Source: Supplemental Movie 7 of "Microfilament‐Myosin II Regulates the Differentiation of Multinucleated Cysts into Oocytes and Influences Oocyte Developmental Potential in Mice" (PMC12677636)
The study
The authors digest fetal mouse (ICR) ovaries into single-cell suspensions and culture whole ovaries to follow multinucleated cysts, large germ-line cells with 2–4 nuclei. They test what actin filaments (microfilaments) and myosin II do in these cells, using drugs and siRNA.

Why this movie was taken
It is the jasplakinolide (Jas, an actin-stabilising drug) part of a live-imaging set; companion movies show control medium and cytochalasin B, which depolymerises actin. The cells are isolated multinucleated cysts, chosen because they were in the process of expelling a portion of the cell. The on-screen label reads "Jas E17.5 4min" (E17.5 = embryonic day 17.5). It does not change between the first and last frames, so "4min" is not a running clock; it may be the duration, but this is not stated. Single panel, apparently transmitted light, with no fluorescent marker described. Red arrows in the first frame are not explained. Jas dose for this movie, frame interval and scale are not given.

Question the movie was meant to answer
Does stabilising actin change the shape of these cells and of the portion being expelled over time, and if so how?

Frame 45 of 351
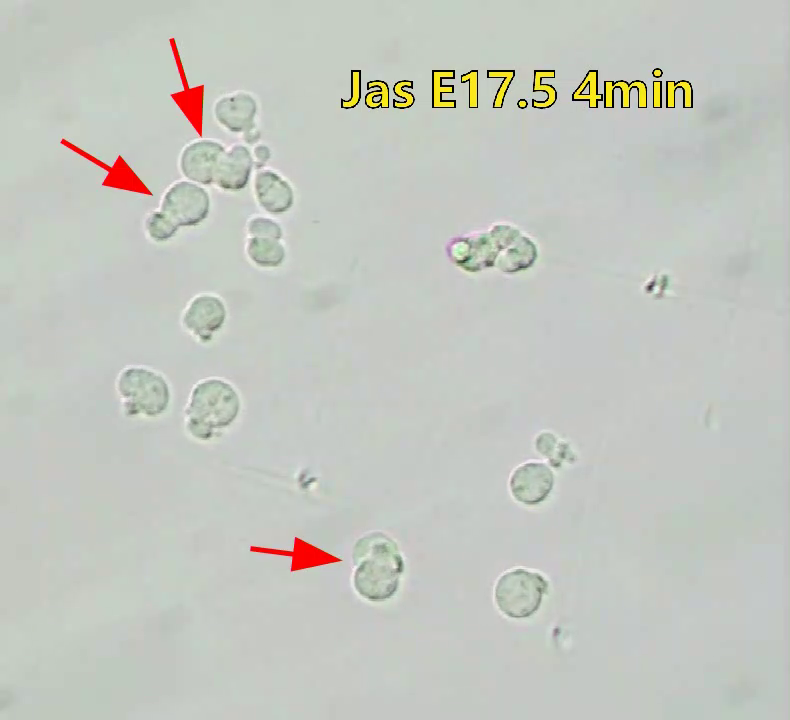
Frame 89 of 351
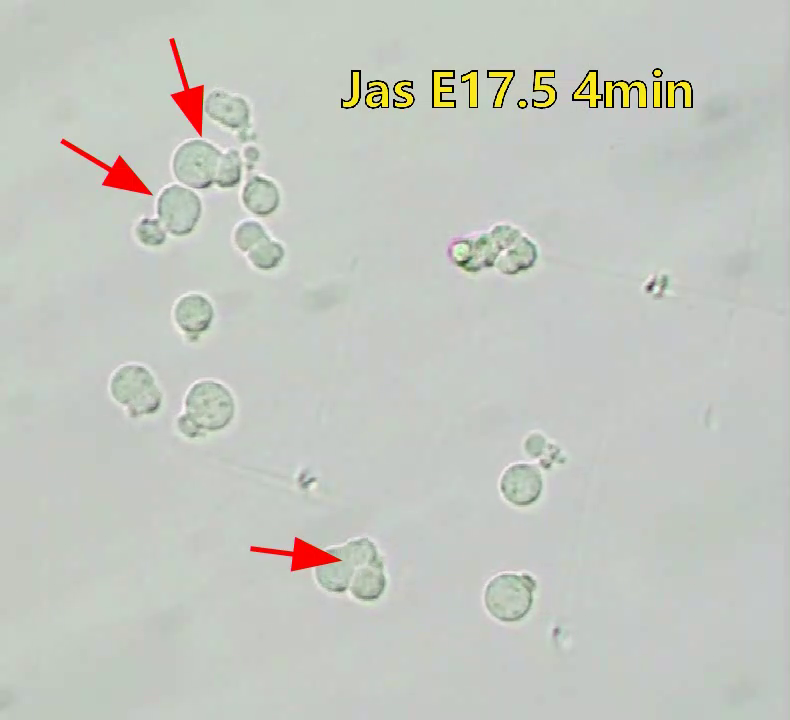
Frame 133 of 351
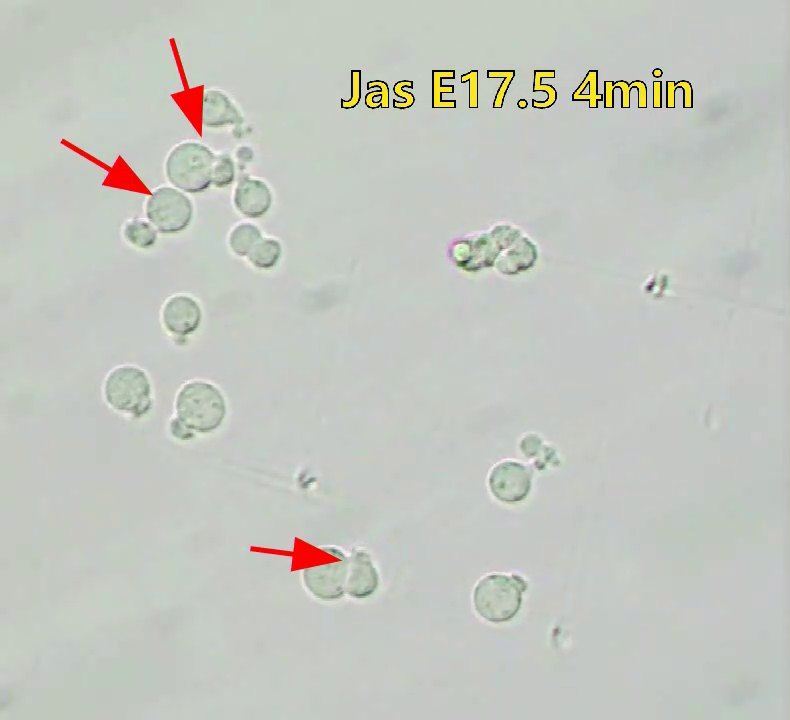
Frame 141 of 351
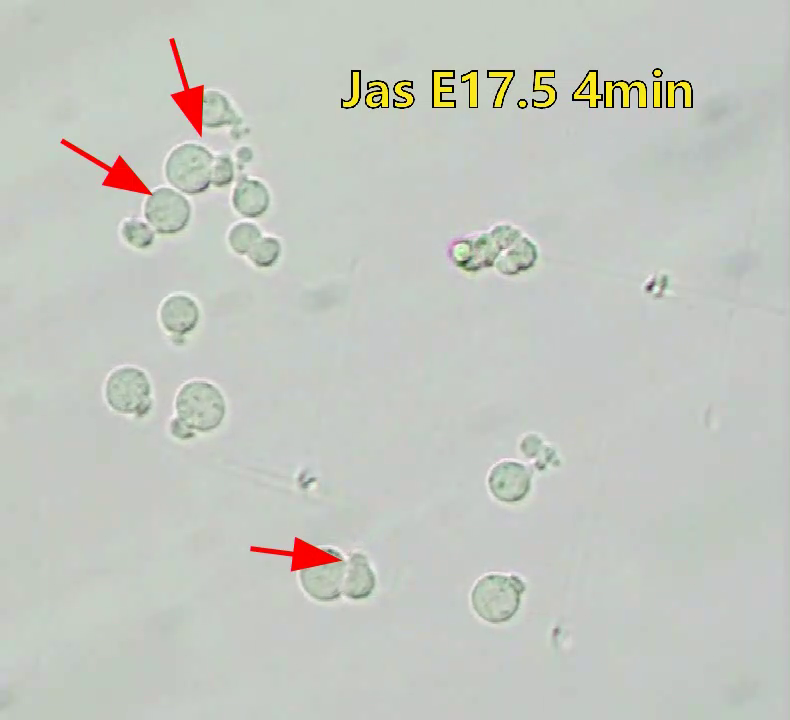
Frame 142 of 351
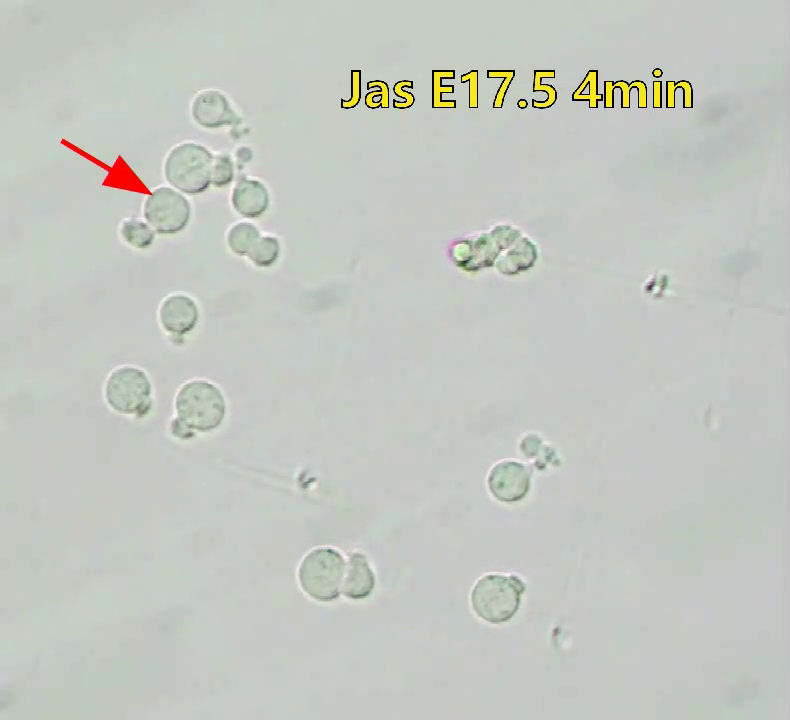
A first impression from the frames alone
Two successive outgrowths at different sites, with the first drained as the second becomes the main body. A pale lobe forms on top first (about frames 21-61). A fringe then appears along the left flank by about frame 81 and is a large lobe at frame 89, after which the upper lobe shrinks away and the original body is left as a tapered side lobe. Ordinary blebs are usually retracted after the cortex reassembles beneath them (established). Here the second outgrowth is kept and rounds up, as if no cortex able to retract it was rebuilt, or as if the weak zone moved along the cell. The apparent burst adjoins the likely recording join at frame 89, so its speed is not reliable.

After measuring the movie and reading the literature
Drug-treated germ cell shifts into its own bulge
In 1 of 11 cells in one movie with an actin-stabilising drug, a fetal mouse germ-line cell forms a pale bulge that extends round its side, swells suddenly and becomes the round main body while the original body is left as a small tapered appendage; whether this is one spreading bulge or two cannot be settled from this view.

The tests that would decide this, depth imaging and membrane or actin markers, cannot be run on a single transmitted-light movie. What follows is shape only.

The lowest arrowed cell starts as a broad body with a small knob and a side lobe. Between frames 17 and 31 a pale lobe rises on top while the visible body shrinks from about 53 x 55 to 45 x 42 pixels. If both are round in depth, about half of the body has moved by then; a lobe hidden at the start would undo that estimate.

From about frame 56 a dark oblique edge crosses the body, and from about frames 64-72 a pale rim runs down the left flank, with no clear gap from the upper lobe. The left edge advances about two pixels per frame over frames 77-84. The footprint rises from about 2,746 to 3,701 pixels between frames 78 and 84, a step made uncertain by the red arrow; between frame 1 and arrow-free frame 142 the rise is 22%. Reference cells barely move over 79-84 and jump at 88-89. The swelling is therefore real and precedes the join, contrary to the first reader's caution. With no frame interval its real speed is unknown.

The upper lobe keeps its outline through frame 86 and shrinks only later, so draining of one into the other was not seen directly. The left lobe rounds up and the original body stays as a tapered remnant to frame 351.

A single lobe that wraps the body and then swells or unfolds fits best, at about even odds. Its sudden advance and the three regions at frames 84-88 speak for two blebs; the oblique edge also fits a lobe swinging out from over or under the body. Whether any lobe lacked cortex is untested.

The two-lobe sequence occurs in 1 of 11 cells. A lobe becoming the main body is clear in 2 of 11 and probable in one more. It was not seen in the control or cytochalasin B movies, but those cells were not tracked one by one and the control has a cut at frame 182. Automated roundness did not show general rounding in the drug, so no drug effect is claimed.

The paper says only that expulsion is accelerated; its Jas figure, S4, was unavailable. Mouse fetal germ cells are known to bleb and retract, and zebrafish cells can keep one bleb, although jasplakinolide undoes that state. What is left as new is small: in two cells the apparent remnant is the old body, which matters for reading 'accelerated expulsion'.

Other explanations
(a) Two independent blebs, the second from about frames 64-72 (about 20%). FOR: abrupt advance at 77-84; three regions at 84-88. AGAINST: continuous outline. (b) Lobe already present over or under the body that swings out (about 20%). FOR: oblique internal edge; footprint jump with the rest of the outline nearly still. AGAINST: no rigid turn of the whole cell through frame 86; the pale upper lobe is first seen as a small film. It overlaps the preferred account and cannot be excluded without depth. (c) Separate nucleated compartments of a cyst rounding up, i.e. ordinary expulsion (about 9%). FOR: the paper shows 2-4-nucleus cysts with actin between nuclei. AGAINST: the lobe grows from a film while the body shrinks. (d) Splice or compression artefact for the swelling (about 1%): no field jump at 79-84.

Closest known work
PMC13226715 (opened at keyword passages), nearest: mouse fetal germ cells bleb at the mitosis-to-meiosis transition and blebs retract as actin rises; 1 uM jasplakinolide lowers blebbing with cell death. Same: mouse fetal female germ cells, blebbing, same drug. Differs: earlier stage (E12.5 + 2 d), 16 h drug, blebs retract; here E17.5 isolated cells and a lobe that is kept and becomes the main body. PMC4328143 (opened): failed bleb retraction makes zebrafish progenitors stable-bleb cells. Same: a retained bleb reorganises the cell. Differs: there jasplakinolide abolishes the polarised shape. PMC6391022 (abstract only): zebrafish germ-cell blebs fill at constant cell volume. PMC4522647 (abstract only): large leader blebs. What is left as new: only the retained lobe becoming the main body in 2 of 11 mouse cells in Jas, cause unknown. Circus movements of blebs are a recalled lead, not opened.

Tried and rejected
Early outlines failed or excluded the arrow-covered lobe; the bridged version is approximate. Grid of the second cell first mis-cropped, redone. Population roundness did not support a general rounding in Jas: median minor/major 0.80 at frame 1, 0.82 at 145, 0.70 at 351, while the control stayed 0.56-0.61; it merges touching cells, so it neither proves nor excludes rounding, and the Jas field was already rounder at the start. Test for looping or swapped clips in the control: cut at frame 182; frame 363 against 1 correlates 0.37 with arrows in only one frame, inconclusive, which weakens the control comparison.

